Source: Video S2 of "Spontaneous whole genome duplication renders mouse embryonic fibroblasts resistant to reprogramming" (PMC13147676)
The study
The authors culture primary mouse embryonic fibroblasts (MEFs), follow their cell cycle, nuclear number and DNA content, and ask how changes in genome content relate to reprogramming into iPSCs.

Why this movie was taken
It belongs to a set of time-lapse movies tracking individual MEFs in ordinary culture, apparently without drug treatment. The cells stably express the FUCCI reporter: mCherry-Cdt1(30–120), red, marks G1; mAG-Geminin(1–110), green, marks S/G2/M. Single panel, phase contrast overlaid with red and green fluorescence, Incucyte SX5, 10× objective, one image every 20 min. The printed clock runs from 0d 0h 0m to 1d 11h 20m. Printed scale bar 300 µm.

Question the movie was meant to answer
How does the tracked cell move through its cell cycle, judged by reporter colour and cell shape, and what happens to its nucleus and cell number over this time?

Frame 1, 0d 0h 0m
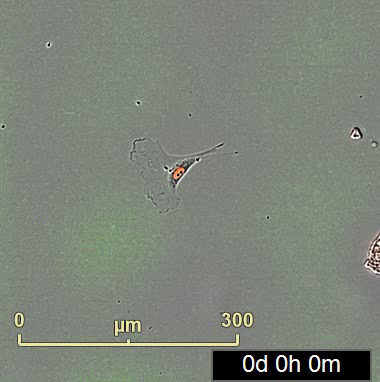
A single mouse embryonic fibroblast is in G1, or possibly a G0-like state, and is spread and polarised for migration. Its one compact nucleus is filled with mCherry-Cdt1 and shows no evident mAG-Geminin; the patchy Geminin-channel haze outside the cell is background. FUCCI works because two ubiquitin ligases take turns: SCF-Skp2 destroys the Cdt1 fragment once S phase begins, while APC/C-Cdh1 destroys the Geminin fragment from late mitosis through G1. The nucleus therefore reports which degradation system is active, but not how many genome copies it holds.

The two dark bodies inside the nucleus are probably nucleoli, as expected of an interphase nucleus with intact organisation. Around it lies granular, organelle-rich cytoplasm. A wide, thin lamella with a ruffled edge spreads to one side, probably driven by actin assembly, while narrow tails on the opposite side remain attached, so the cell is probably heading toward the lamella.

In a normal cycle, this cell would replicate its DNA, round up, segregate its chromosomes and split into two mononucleate daughters. Failed cytokinesis would instead leave one binucleate cell, and skipped mitosis one nucleus with doubled DNA. With few neighbours, the cell can be followed individually to see which route it takes.

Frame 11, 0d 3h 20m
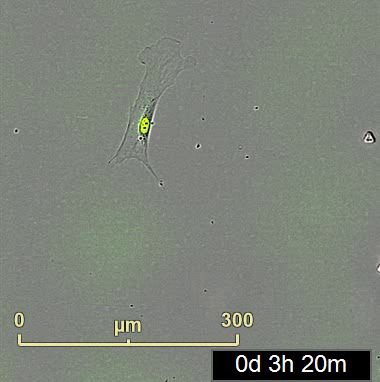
The fibroblast is crossing from G1 into S phase. mAG-Geminin builds up steadily in the nucleus, clear by about 1 h 40 min and strong by 3 h 20 min, while mCherry-Cdt1 persists at a declining share of the signal. Geminin can accumulate only once APC/C-Cdh1 is switched off, probably by rising cyclin-CDK2 activity and Emi1. The overlap fits G1/S or early S, before SCF-Skp2 has cleared the Cdt1 fragment, although the reporter does not show DNA synthesis directly. The starting state was therefore probably late G1 rather than G0-like.

The nucleus stays single, with its two probable nucleoli intact, as expected in interphase. The cell keeps crawling: two lamellae compete at first, then one narrows into a trailing process while the other becomes the dominant front. This probably reflects Rac-driven actin assembly winning at one end and actomyosin contraction elsewhere, and it carries the nucleus roughly 90 µm.

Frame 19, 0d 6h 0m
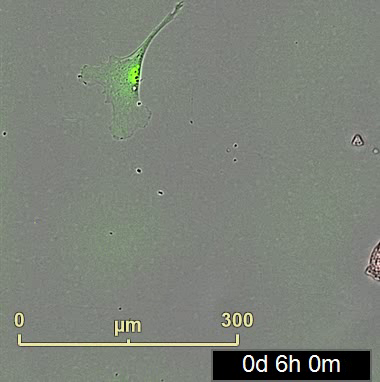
The fibroblast is now in S phase by its reporters. mCherry-Cdt1 still overlaps Geminin in the nucleus through about 5 h, then falls until mAG-Geminin dominates by 6 h, consistent with SCF-Skp2 destroying the Cdt1 fragment while APC/C-Cdh1 stays off. Geminin also builds up in the cytoplasm, probably because the accumulating reporter is incompletely confined to the nucleus. Nuclear envelope breakdown is unlikely, since the nucleus remains brighter than the cytoplasm and the probable nucleoli persist.

The cell also reverses polarity. Between 3 h 40 min and 4 h 20 min its rear lets go and the body springs forward, carrying the nucleus roughly 80 µm, probably through actomyosin contraction and adhesion release. This brief compaction is not mitotic rounding, as attached processes and an interphase-like nucleus remain. New lamellae then spread from the former rear, while the old front narrows into a long tail, presumably as actin assembly shifts to the opposite side.

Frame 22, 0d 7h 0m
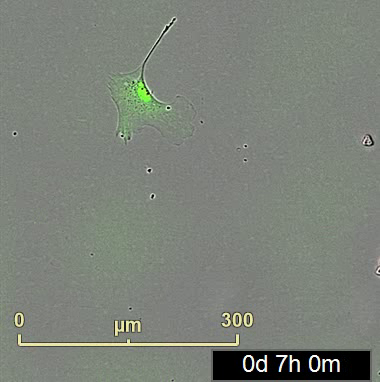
The fibroblast continues through S phase by its reporters, or possibly later in S/G2, since FUCCI does not separate the two. mAG-Geminin fills the single nucleus with little visible mCherry-Cdt1 left, so SCF-Skp2 has probably nearly finished clearing the Cdt1 fragment while APC/C-Cdh1 stays inactive. The nucleus remains brighter than the cytoplasm and the cell stays flat, so nothing suggests mitosis. Some dark bodies now lie along the nuclear margin and may be vesicles or lipid droplets, which makes the earlier nucleolus identification less certain.

The cell is choosing among competing fronts. One lobe shrinks to spiky remnants, a second narrows and pulls back by 7 h, and a third expands into a broad, thin lamella, probably where Rac-driven actin assembly persists. The old front is now clearly the tail: it thins to a strand and its tip withdraws about 30 µm, while the nucleus advances roughly 20 µm away from it, consistent with actomyosin contraction and gradual adhesion release.

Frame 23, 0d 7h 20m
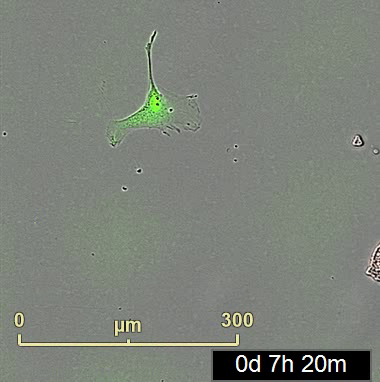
The fibroblast settles its contest between fronts and moves toward its broad lamella, staying in S or S/G2 by its reporters. Relative to the fixed debris, the lamella's leading edge advances about 20 µm and the nucleus about 30 µm, while the tail tip withdraws about 20 µm. The upper part of the opposite flank lets go, leaving faint traces on the substrate that are probably retraction fibres, but its lower lobe stays anchored. The cell edge between that lobe and the tail becomes a taut, concave arc, as expected of actomyosin tension between two adhesions. Dark folds now line the lamella's formerly smooth margin and are probably actin ruffles where protrusion outruns adhesion.

mAG-Geminin remains concentrated in the single nucleus. The brighter cytoplasm probably reflects a narrower, thicker cell body rather than new reporter or envelope breakdown. Two rounded dark bodies again lie within the nuclear outline, which modestly favours nucleoli, though overlying vesicles are possible.

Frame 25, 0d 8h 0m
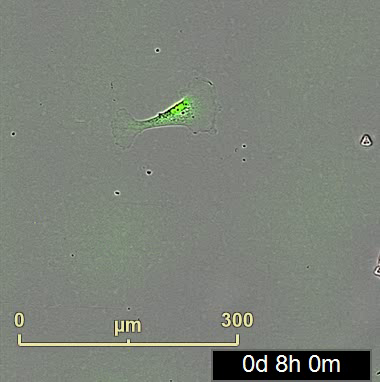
The fibroblast releases its old tail and re-spreads as a bipolar cell, still in S or S/G2 by its reporters. It first contracts: by 7 h 40 min the tail shortens about 15 µm, the opposite lobe narrows to a spike and the lamella pulls back slightly, consistent with actomyosin tension across all three attachments. By 8 h the tail has gone. The refractile body where its tip had been may be a torn-off remnant, or debris. Broad, thin lamellae now fan from both remaining ends, resembling the retraction-induced spreading known in fibroblasts, where tail release frees membrane and relaxes tension. This corrects the earlier view that the front contest was settled.

The single nucleus lengthens along the new axis, probably squeezed by the narrowed cell body. mAG-Geminin stays concentrated in it, so this brief compaction was not mitotic rounding. Several dark bodies in and around the nucleus make vesicles likely for at least some.

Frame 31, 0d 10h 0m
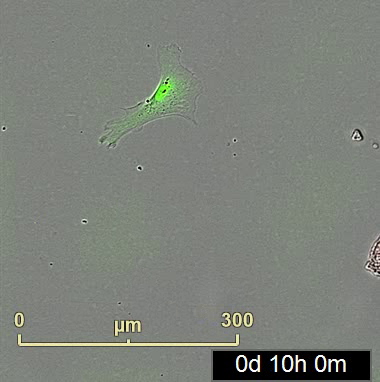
The fibroblast reorients again, this time toward a new front beside the nucleus, and stays in S or S/G2 by its reporters. It first explores both ends. A spike reaches about as far as the traces left on the substrate by 8 h 20 min, then shortens, suggesting that it briefly followed retraction fibres. The long lower process pushes a rounded lamella out roughly 50 µm by 9 h, but it withdraws in the next frames and its tip ends frayed, as though actomyosin contraction overcame weak adhesions.

Meanwhile a lobe emerging at 8 h 20 min on the opposite side grows steadily into a thin lamella. Relative to fixed debris, the nucleus moves about 20 µm toward it. Sustained Rac-driven actin assembly there is the likely cause.

mAG-Geminin remains concentrated in one intact nucleus, with no evident mCherry-Cdt1, so APC/C-Cdh1 is probably still off. The dark bodies shift around and over the nucleus between frames, which favours mobile vesicles over the earlier nucleolus identification for most of them.

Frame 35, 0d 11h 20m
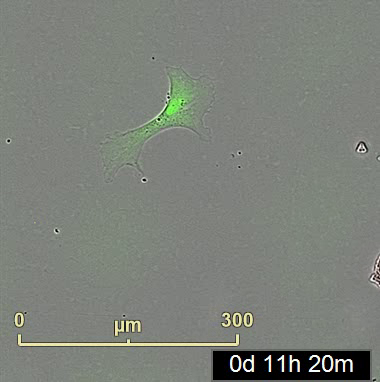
The fibroblast now pulls in two directions, with opposing lamellae on either side of the nucleus, and stays in S or S/G2 by its reporters. The lower process, which looked like a failing front at 10 h, recovers: a rounded lamella forms at its split tip by 10 h 40 min, another bulges from its flank by 11 h, and by 11 h 20 min the fingers have joined into a broad sheet reaching about 30 µm farther. One corner touches the refractile body, perhaps guided by the faint strand beside it.

The lamella beside the nucleus gains only about 10 µm and the upper lobe withdraws about 15 µm, so the nucleus moves little. The narrowed waist and smooth concave edges suggest actomyosin tension between both anchored ends. The earlier idea of one new dominant front was therefore premature.

mAG-Geminin remains concentrated in one nucleus. The dark bodies over it at 10 h 40 min mostly lie beside it by 11 h 20 min, further favouring vesicles over nucleoli.

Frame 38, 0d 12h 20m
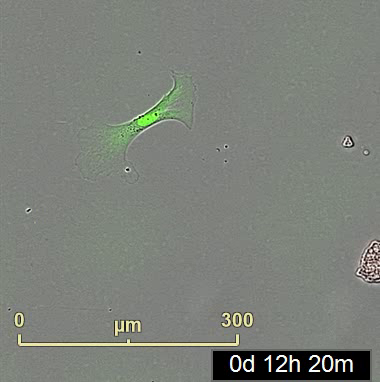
The fibroblast resolves its tug-of-war in favour of the lower front and shifts its body toward it, staying in S/G2 by its reporters. The front first extends ragged fingers, throws up a dark fold by 12 h, probably a ruffle, then fills in as a smooth, thin lamella about 15 µm further out by 12 h 20 min. Meanwhile the opposite end narrows and withdraws about 10–15 µm. The nucleus advances roughly 30 µm relative to fixed debris, mostly in the last 20 min, consistent with rear actomyosin contraction once frontal adhesions hold.

A small lobe spreads around the refractile body, which shifts about 10 µm toward the cell, perhaps dragged by rearward actin flow.

The single nucleus becomes narrower along the migration axis while retaining mAG-Geminin without evident mCherry-Cdt1. APC/C-Cdh1 therefore probably remains off, with no mitotic rounding. Granules, probably vesicles, now cluster ahead of it, but one small central spot persists and could be a nucleolus.

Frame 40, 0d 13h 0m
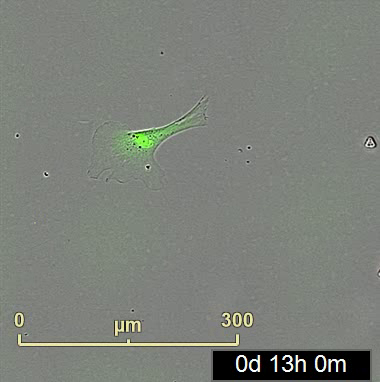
The fibroblast commits to its lower front and drags its body into it, staying in S/G2 by its reporters. Relative to fixed debris, the nucleus advances steadily by about 45 µm in 40 min, while the leading margin gains only about 10–15 µm at its outer side. The move is thus mainly body translocation into lamella already laid down. At the rear, the upper corner pulls in about 40 µm, mostly in the first 20 min while the lower corner holds, narrowing a broad end into a tail; uneven adhesion release under actomyosin tension is likely. The small lobe around the refractile body fuses with the main sheet, and dark, scalloped folds at the front suggest ruffling or local withdrawal.

The nucleus becomes rounder as it leaves the narrow waist, probably relieved of lateral squeezing, since the cell stays flat and mAG-Geminin remains nuclear. The small central spot persists as surrounding granules rearrange, strengthening the case that this one is a nucleolus.

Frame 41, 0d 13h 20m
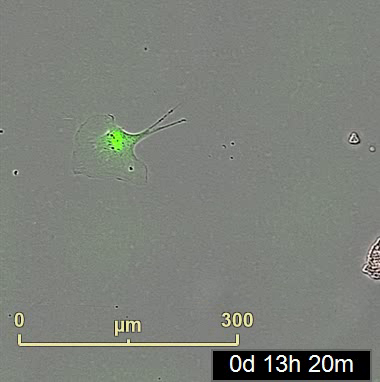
The fibroblast is dismantling its rear while its front holds, staying in S/G2 by its reporters. The broad tail splits within 20 min into two thin, tense strands: the membrane between its corners recedes roughly 60 µm toward the cell body, while the upper tip withdraws about 20 µm relative to fixed debris and the lower only about 5–10 µm. This suggests that two focal adhesions still resist actomyosin contraction after the weaker attachment between them gives way; the beaded upper strand may be becoming a retraction fibre.

The nucleus advances about 20 µm into the lamella, whose outer margin gains only a few micrometres. The scalloped front fills in and smooths, while a ruffled lobe spreads about 10 µm beside the nucleus, so the earlier local withdrawals were transient.

The nucleus now lies elongated across the migration axis, probably reflecting altered cytoskeletal tension or rotation. mAG-Geminin remains concentrated around the persistent probable nucleolus, and the flat cell shows no mitotic rounding.

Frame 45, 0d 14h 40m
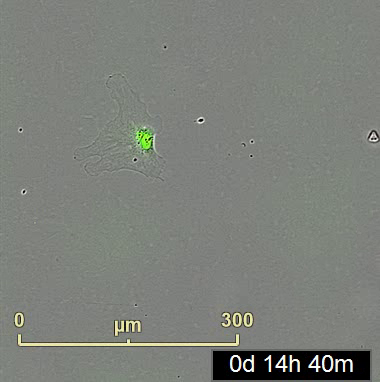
The fibroblast sheds its tail and loses its single-front polarity, while staying in S/G2 by its reporters. The upper strand is gone by 13h 40m and the lower thins to a thread. By 14h only a compact body remains exactly where that strand's tip was anchored, probably a remnant torn off because the adhesion outlasted the membrane strand. This supports the earlier torn-off reading of the refractile body at the first tail.

The released cell then extends a lobe beside the nucleus, slowly at first but by about 50 µm in total, as expected if tail release frees membrane and lowers tension. The old front advances about 25 µm but breaks into two lobes around a cleft, and the nucleus drifts about 15 µm back to the concave rear.

mAG-Geminin remains nuclear while its cytoplasmic haze fades, probably because the cell spreads thinner. Faint mCherry-like spots near the probable nucleolus vanish by 14h 40m, so they do not indicate G1 re-entry.

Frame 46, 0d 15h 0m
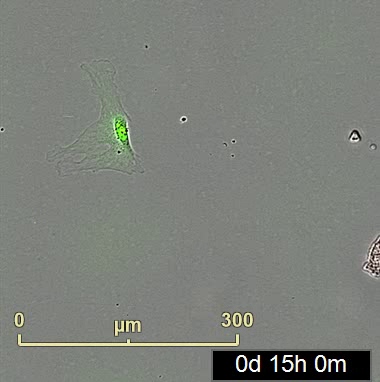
The fibroblast is stretching between two opposed fronts and pulling its trailing side straight, while remaining in S/G2 by its reporters. Relative to fixed debris, the upper lobe advances about 20 µm and flares at its tip, and both lobes of the older front gain about 10–15 µm. The small lobe on the rear flank withdraws, so that side becomes a taut, nearly straight edge, probably under actomyosin tension. The nucleus moves about 15 µm toward the upper arm and narrows along this edge, consistent with lateral squeezing. A dark particle beside it moves along, so the cell is probably carrying it on its surface or inside.

mAG-Geminin stays concentrated in one nucleus, and the flat cell shows no mitotic rounding. Cytoplasmic haze returns even though the cell has not become visibly more compact, which weakens the earlier explanation that spreading caused it to fade; focus or display scaling may contribute.

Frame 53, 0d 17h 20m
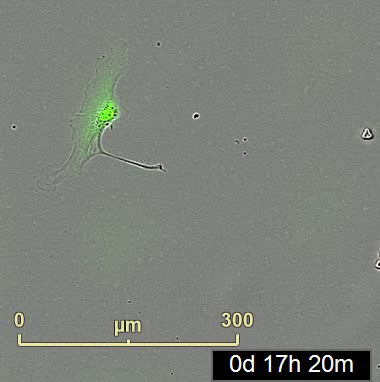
The fibroblast breaks its two-way stretch by opening a third front on the flank opposite its taut edge, staying in S/G2 by its reporters. Until 16h it narrows instead: the upper lobe of the older front thins to a spike and withdraws, and dark folds crown the upper arm. A ragged lamella then fills the concave flank by 16h 40m and broadens, probably through renewed Rac-driven actin assembly, while the lower front extends about 45 µm.

Relative to fixed debris, the nucleus moves roughly 40 µm toward the new lamella. The straight trailing edge bows inward between the upper arm and lower rear corner, whose tip stays anchored. Between 17h and 17h 20m that corner's broad arm collapses into a thin, dark strand, probably as actomyosin contraction withdraws cytoplasm faster than its adhesion releases.

The single nucleus is squeezed slender by 16h, then widens as this flank spreads. Its mAG-Geminin appears brighter, compatible with continued accumulation, but the cell remains flat and shows no mitotic rounding.

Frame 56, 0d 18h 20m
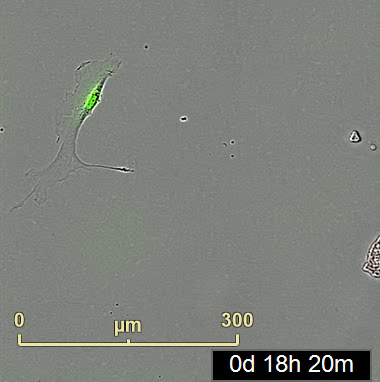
The fibroblast is still pulled between several anchors, and a failed protrusion on its rear flank ends with the nucleus squeezed against a taut edge; by its reporters it stays in S/G2. A small lamella grows beside the nucleus by 17h 40m, folds at its margin by 18h and is gone 20 min later, as expected when actin protrusion outpaces adhesion. Contraction then straightens that flank, and the nucleus narrows and moves about 20 µm toward the upper arm, mostly after 18h.

Relative to fixed debris, the dark tail strand's tip withdraws about 25 µm by 18h, then holds, suggesting it slipped and re-anchored without tearing off. The upper arm shortens but broadens, with dark edge folds, probably ruffles. The lower front's rounded lamella breaks up, leaving a frayed lobe and a thin spike reaching about 35 µm farther.

mAG-Geminin remains concentrated in one nucleus while the cytoplasmic haze fades, arguing against envelope breakdown; focus or display scaling could contribute to the fading.

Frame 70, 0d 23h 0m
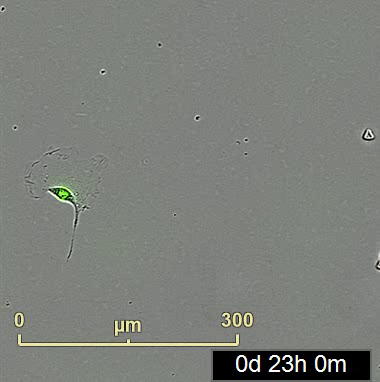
The fibroblast first commits to its lower front, then reverses and rebuilds itself as a fan-shaped cell, all while its reporters keep it in S/G2. The tail strand has gone by 18h 40m, and relative to fixed debris the nucleus travels about 100 µm between 19h and 20h. The upper arm shortens strongly, consistent with adhesion release and actomyosin contraction pulling the body into the old front. After 20h 40m the nucleus heads back, as new lamellae spread on the former rear side. By 23h one thin fan with folded margins lies opposite a single slender tail, with the nucleus at its base, probably reflecting actin assembly concentrated on one side.

The nucleus changes shape with the body around it: rounded at 19h and 20h, a spindle against a taut edge by 20h 40m, nearly round again at about 21h 40m–22h with lamellae spread on several sides, then a spindle once more. Reversible squeezing fits this better than lasting remodelling. Geminin haze in the cytoplasm is strongest at about 19h, but the cell stays attached, so envelope breakdown is unlikely.

mAG-Geminin has now persisted for about 21 h without division. Many cultured fibroblasts finish S/G2 in roughly half that time, so slow replication or a G2 delay is possible; FUCCI cannot tell which.

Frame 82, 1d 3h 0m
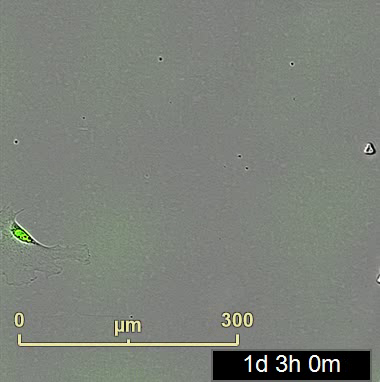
The fibroblast reverses polarity yet again, still in S/G2 by its reporters. It first follows its fan: the slender tail shortens and is gone by 0h 20m, while two long arms extend from the fan. By 1h a thin lamella has opened on the former rear side. The arms then collapse into one dark, beaded strand by 1h 40m, probably as actomyosin contraction drains cytoplasm while the tip adhesion holds. Relative to fixed debris, the nucleus curves into the new lamella, ends roughly 70 µm away, and hardly moves after 1h 40m. By 3h the strand has disappeared; its tip may have retracted or been swept away, since nearby particles vanish too.

mAG-Geminin remains strong in one nucleus after about 25 h, with no visible rounding or division, so a completed mitosis is unlikely and a prolonged S or G2 more plausible. Several dark spots within it from 1h 40m fit multiple nucleoli, though overlying vesicles remain possible. Part of the cell now lies outside the field.

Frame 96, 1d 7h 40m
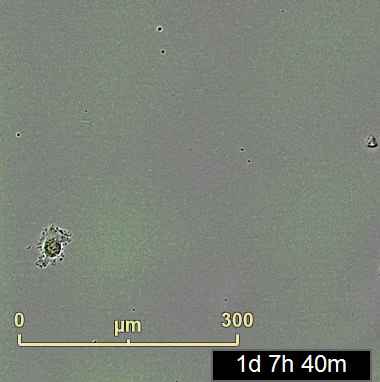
The fibroblast finally enters mitosis, is held there for about 3 h, and then appears to leave it without dividing. At 4h it is still spread, with long processes; by 4h 20m it has pulled in, leaving retraction fibres, and by 4h 40m it is a refractile sphere, as expected of mitotic rounding. mAG-Geminin now fills most of this body, consistent with nuclear envelope breakdown, about 26 h after the reporter first appeared, so S/G2 was prolonged.

Geminin stays at a steady level until 7h, suggesting that the spindle checkpoint was restraining APC/C, though chromosomes are not resolved. It then collapses to near background by 7h 20m, while the cell is still one rounded, slightly oval body with no cleft, and one cell with a ragged margin re-spreads by 7h 40m. Two other fibroblasts in this study's movies pass from spread shape through rounding to Geminin loss within about 40 min, and both are visibly constricted or paired around the time Geminin falls.

Abrupt APC/C activation without cleavage favours mitotic slippage; a furrow that formed and regressed within one 20 min interval remains possible. Blebbing death with reporter leakage is also not excluded. Faint mCherry-Cdt1 may mark early G1. Nuclear number and DNA content cannot yet be judged.

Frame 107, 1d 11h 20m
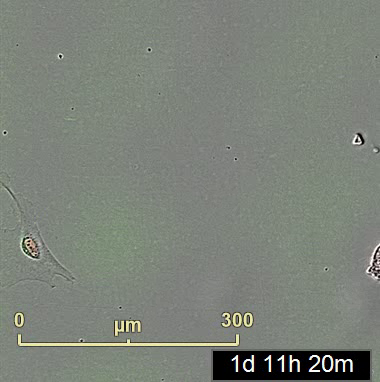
The fibroblast has left mitosis without dividing and re-entered G1 as one living cell. Within 40 min it respreads into a broad fan, and mCherry-Cdt1 becomes increasingly evident in its nucleus while mAG-Geminin stays low. This fits APC/C-Cdh1 destroying Geminin while loss of SCF-Skp2 activity lets Cdt1 accumulate. Sustained spreading and migration argue against the blebbing death considered earlier.

No second daughter appears; the granular body at the far edge has been there since the start and is not a product of this division. The nucleus first looks irregular and folded, but from about 10h 20m one oval outline encloses several probable nucleoli. In another movie of this study, a fibroblast that fails cytokinesis shows two clearly separate nuclei at similar image scale, so mitotic slippage, or regrouping of chromosomes into one nucleus, is favoured over a binucleate cell here. Closely apposed or overlapping nuclei are not strictly excluded. If replication was complete, this is probably a tetraploid G1 cell; FUCCI cannot measure DNA content.

The cell soon resumes reversing polarity: its fan frays and withdraws while a new lamella spreads from the former rear. Its nucleus turns back with it, so adhesion and actin-driven motility have evidently recovered.

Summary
FUCCI reports which ubiquitin ligase is active: APC/C-Cdh1 removes Geminin in G1, and SCF-Skp2 removes Cdt1 in S/G2. The fibroblast began in G1 with one mCherry-Cdt1-positive nucleus. mAG-Geminin appeared by about 1 h 40 min and dominated by 6 h, marking entry into S phase. It then persisted until mitosis at about 1d 4h, a prolonged S/G2.

During this time the cell migrated with repeated reversals: probable Rac-driven lamellae competed, actomyosin tension stretched the body between adhesions, and tails released. The nucleus was carried along and reversibly deformed, but stayed single.

Between 1d 4h and 4h 40m the cell rounded up, and Geminin filled most of its body, consistent with mitotic entry and envelope breakdown. Geminin stayed high until 7h, then collapsed by 7h 20m while the cell was still round and uncleaved. One cell re-spread by 7h 40m. mCherry-Cdt1 then rose in its nucleus, and by 11h 20m the flattened, motile cell was back in G1, with no second daughter seen.

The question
The movie answers most of this. The reporter sequence is clear: G1 at 0h, G1/S at about 1h 40m–5h, S/G2 from 6h to about 1d 4h, rounding from then until 7h 20m, and G1 again by 11h 20m. Cell number is also clear: one cell entered mitosis and one emerged.

Nuclear outcome is less certain. Frames from about 10h 20m favour one oval nucleus. Another movie of the study resolves two nuclei after failed cytokinesis at similar image scale, which strengthens this reading, although overlapping nuclei cannot be strictly excluded. Mitotic slippage is the likeliest route, since Geminin fell with no cleft visible; a furrow that regressed between images remains possible. Tetraploidy is inferred, because DNA was not measured.

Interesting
1. The long S/G2 (about 26 h) preceded a mitosis of about 3 h, whereas two other fibroblasts in this study's movies went from spread shape through rounding to Geminin loss within about 40 min. Replication stress or unrepaired damage could cause both delays, although imaging stress or chromosome attachment errors could contribute. The delays are well supported; their link is a guess. Live PCNA and 53BP1 reporters, with H2B to follow the chromosomes, would test it. In other cells, overlong mitosis can itself trigger a p53-dependent G1 arrest (PMC12316910), so following this cell longer would show whether it cycles again.

2. The final nucleus looks larger than the starting one, roughly 300 against 160 µm² in outline, with several probable nucleoli. This could reflect doubled DNA, but flattening also enlarges a nucleus's outline, and the final mCherry signal is faint. I am moderately sure of the size difference and unsure of its cause. Confocal nuclear volume, DNA staining and FISH on the same cell would decide.

3. Tail release was followed by new lamellae at about 8h and 13h 40m–14h 40m. Lower membrane tension may permit protrusion and destabilise polarity. The sequence is visible, but causation is uncertain. Laser-severing tails while imaging a Rac sensor and a membrane-tension probe would test it.

